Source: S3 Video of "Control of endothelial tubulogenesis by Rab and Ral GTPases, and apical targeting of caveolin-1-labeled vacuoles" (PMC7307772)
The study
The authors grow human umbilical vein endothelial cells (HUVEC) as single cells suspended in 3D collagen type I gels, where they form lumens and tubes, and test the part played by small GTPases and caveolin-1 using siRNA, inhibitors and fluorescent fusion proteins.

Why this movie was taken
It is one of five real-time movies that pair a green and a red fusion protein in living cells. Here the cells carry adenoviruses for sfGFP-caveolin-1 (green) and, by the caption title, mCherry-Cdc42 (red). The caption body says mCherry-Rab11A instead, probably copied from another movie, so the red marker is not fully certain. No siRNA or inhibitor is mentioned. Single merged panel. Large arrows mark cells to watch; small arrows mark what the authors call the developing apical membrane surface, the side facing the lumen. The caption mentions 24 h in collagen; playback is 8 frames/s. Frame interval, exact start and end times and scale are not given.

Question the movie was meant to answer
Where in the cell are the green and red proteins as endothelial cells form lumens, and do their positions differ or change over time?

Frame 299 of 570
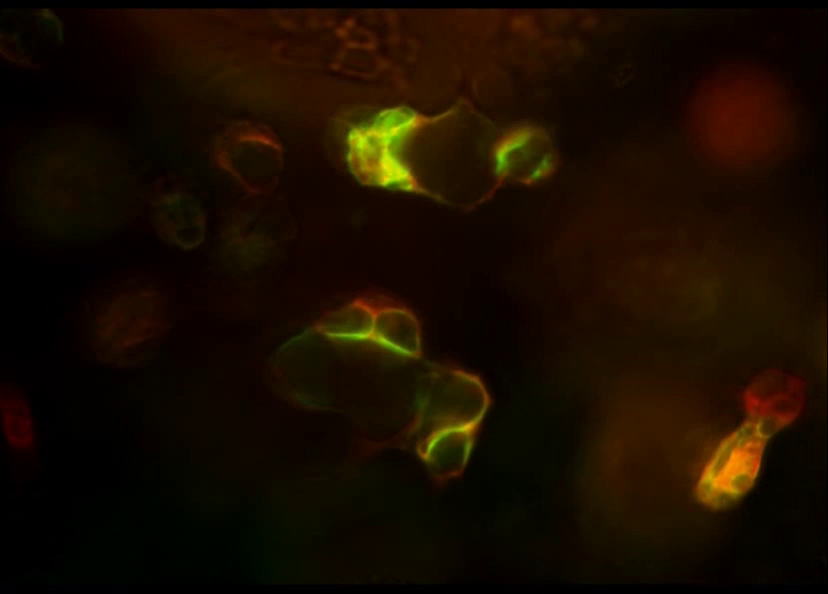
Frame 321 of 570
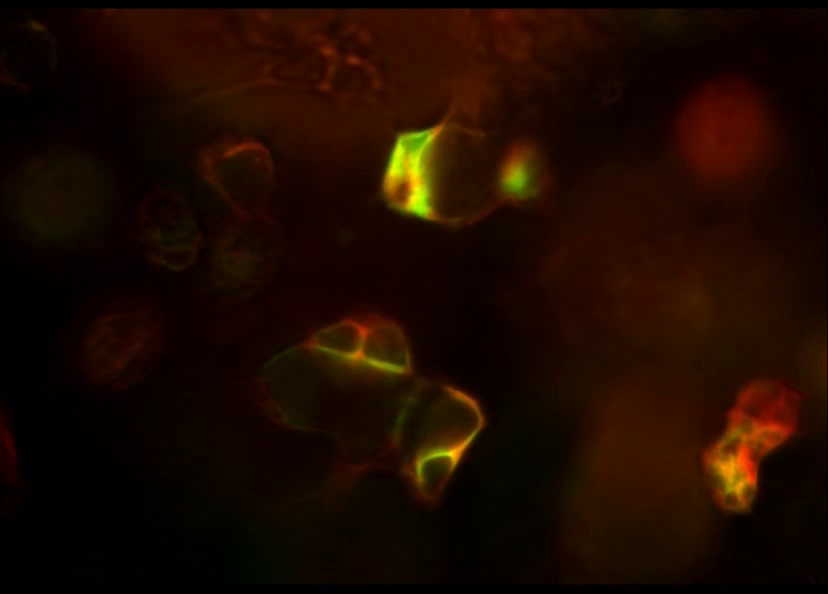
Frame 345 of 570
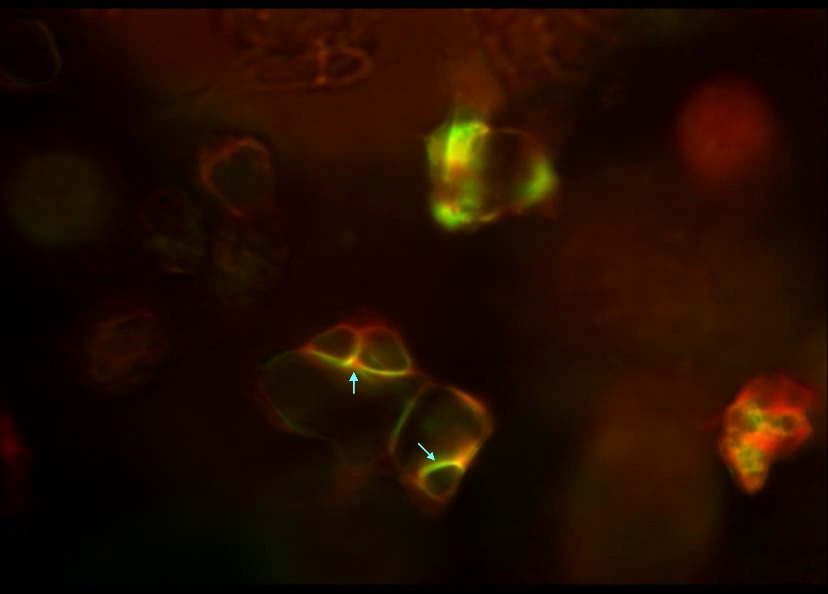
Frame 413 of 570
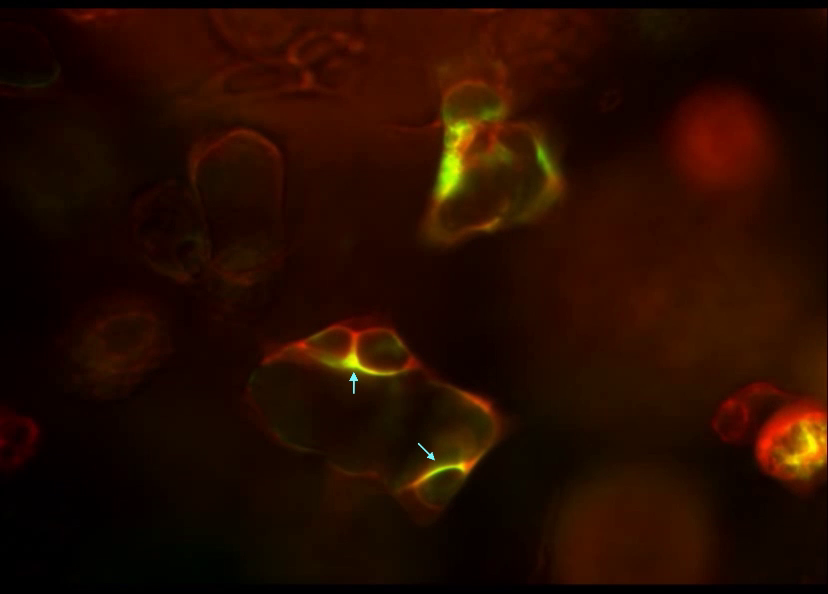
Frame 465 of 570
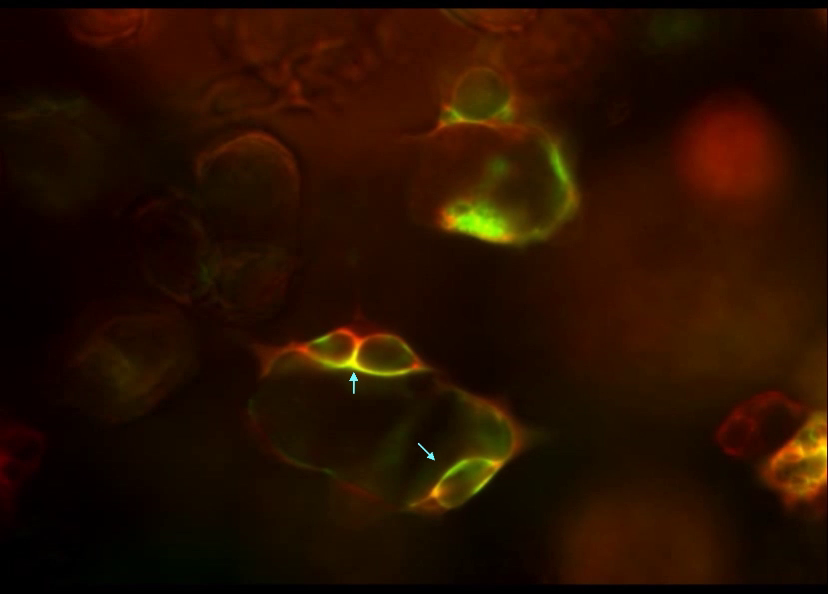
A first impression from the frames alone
A lumen partition recedes from a bright tip and leaves one joined space with little change in outline. In the frames the sharp wall stands until about frame 390 and is gone by about 406. Its in-focus line shortens toward the lumen floor while nearby walls stay sharp. The joined space keeps almost the same outline, with no obvious recoil or collapse. Inference: this may be the opening of a partition between two cells' fluid spaces, with similar pressure on both sides and the membrane drawn back to its base. Vacuole and lumen coalescence is established as a mechanism, but live recession of a caveolin-1-rich partition is rarely seen. A blurred band remaining in its place means part of the wall may survive out of plane.

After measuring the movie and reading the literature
Wall between two endothelial lumens peels back
In one film of human vessel-lining cells hollowing out in a collagen gel, the thin wall between two neighbouring fluid spaces comes free at one end in the imaged plane and shortens to its base over three or four images, while the joined space keeps nearly the same outline.

What could not be tested comes first. The film has no depth, fluid dye or junction marker, so mixing of fluid, complete loss of the wall, equal pressure and ownership by two cells are not shown.

What is seen is a wall going. It stands between the right arrowed cell's upper chamber and the large shared space, running from ceiling to floor at frame 390. Its upper end comes free and the in-focus line shortens from the top only, its upper limit moving from -4 px to 34 at frame 394, 58 at 398, 76 at 402 and 87, the base, at 406. A dot bright in both colours marks the free end. Neighbouring bright walls keep full coverage while the septum falls from 0.76 to 0.08. Frames are blended with a period of 3.92, so this is three or four real images, and no true duration can be given.

The outline claim holds when measured: width grows 4% between frames 390 and 406, and height is 92 against 94 px. But the inward cusp at the wall's base is released by about 12 px by frame 413, as if the wall had been pulling there. The bright tip need not mean gathering of caveolin-1, since a patch was already on the wall.

The best reading is a breach followed by retraction of the edge. Against it, a diffuse band remains, so part of the wall probably survives out of plane, and an older hole drifting through focus is still possible.

Partition loss is seen in 4 of 5 movies, with one event followed in each, but the way it goes differs. S1 loses its wall in about one image and S4 in one or two, both without a tip. In S2 a stump holds at 25 px to frame 306 and then vanishes by 336. S5 shows no opening. A shortening free end is thus seen in 2 of 4 events and a bright receding tip in 1 of 4. No general mechanism follows from this.

The paper reports vacuole fusion. Its fixed cells show adjoining walled spaces at earlier times and single open lumens later, but not the opening. Neighbouring MDCK lumens are known to fuse by breaking the junctions between them. What is left as new is one live view of the wall drawing back in endothelial cells.

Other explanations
1. A hole already present above or below the plane, whose rim drifts through it: about 20%. For: wide-field blur, the remaining band, no z-stack. Against: neighbouring bright walls do not change focus and the base cusp is released during the event. A hole would still exist, but its growth would not have been seen.
2. Whole intact wall tilting or going out of focus: about 5%. Against: it should blur along its length, not shorten from one end with a sharp tip.
3. Editing or bleaching artefact: under 1%. Blending explains doubled edges only.
4. Not exclusive with the main reading: one cell's vacuole opening into a lumen, in place of an opening between two cells. Cannot be separated without a junction marker. The right cell's ringed vacuole opening at frames 276-284 looks like this kind.

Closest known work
Nearest: PMC12238380 (opened, passages): live MDCK cysts; neighbouring lumens in contact fuse by breaking the cell junctions between them, discussed as pressure against adhesion. Same kind of event; differs in being epithelial, with no retracting membrane edge found in the passages read.
PMC7307772 (source, opened): same cells; vacuole fusion into a lumen, not the opening of this partition.
PMC5598984 (opened, passages): same gel system, vacuoles fuse to make the lumen; no retracting wall found.
PMC4728208 (opened, passages): real-time video of tube formation; says earlier videos show vesicle fusion. Those earlier videos were not seen and may contain such events.
PMC4401649 (opened, passages): zebrafish endothelial self-fusion in pruning; a different geometry.
PMC3899873: search listing only.
Left as new: one live view, in HUVEC, of the wall shortening from a free end with a bright tip.

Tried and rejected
Focus loss of the whole field: rejected. Spliced or repeated frames: one near-duplicate only; blending period 3.92. Tip speed: dropped, too few real images. Protein gathering at the tip: not supported, the patch was there before. Left outline as focus control: too noisy. Fixed-strip measure of the remaining band: unsound after about frame 412, because the band shifts; only a check is used. My earlier statement that the S2 stump shortens over frames 252-336 was wrong: a check shows a stable length to 306, then loss. S4 green control also falls at 334 (0.57), after the event, because the cell moves off the fixed line.

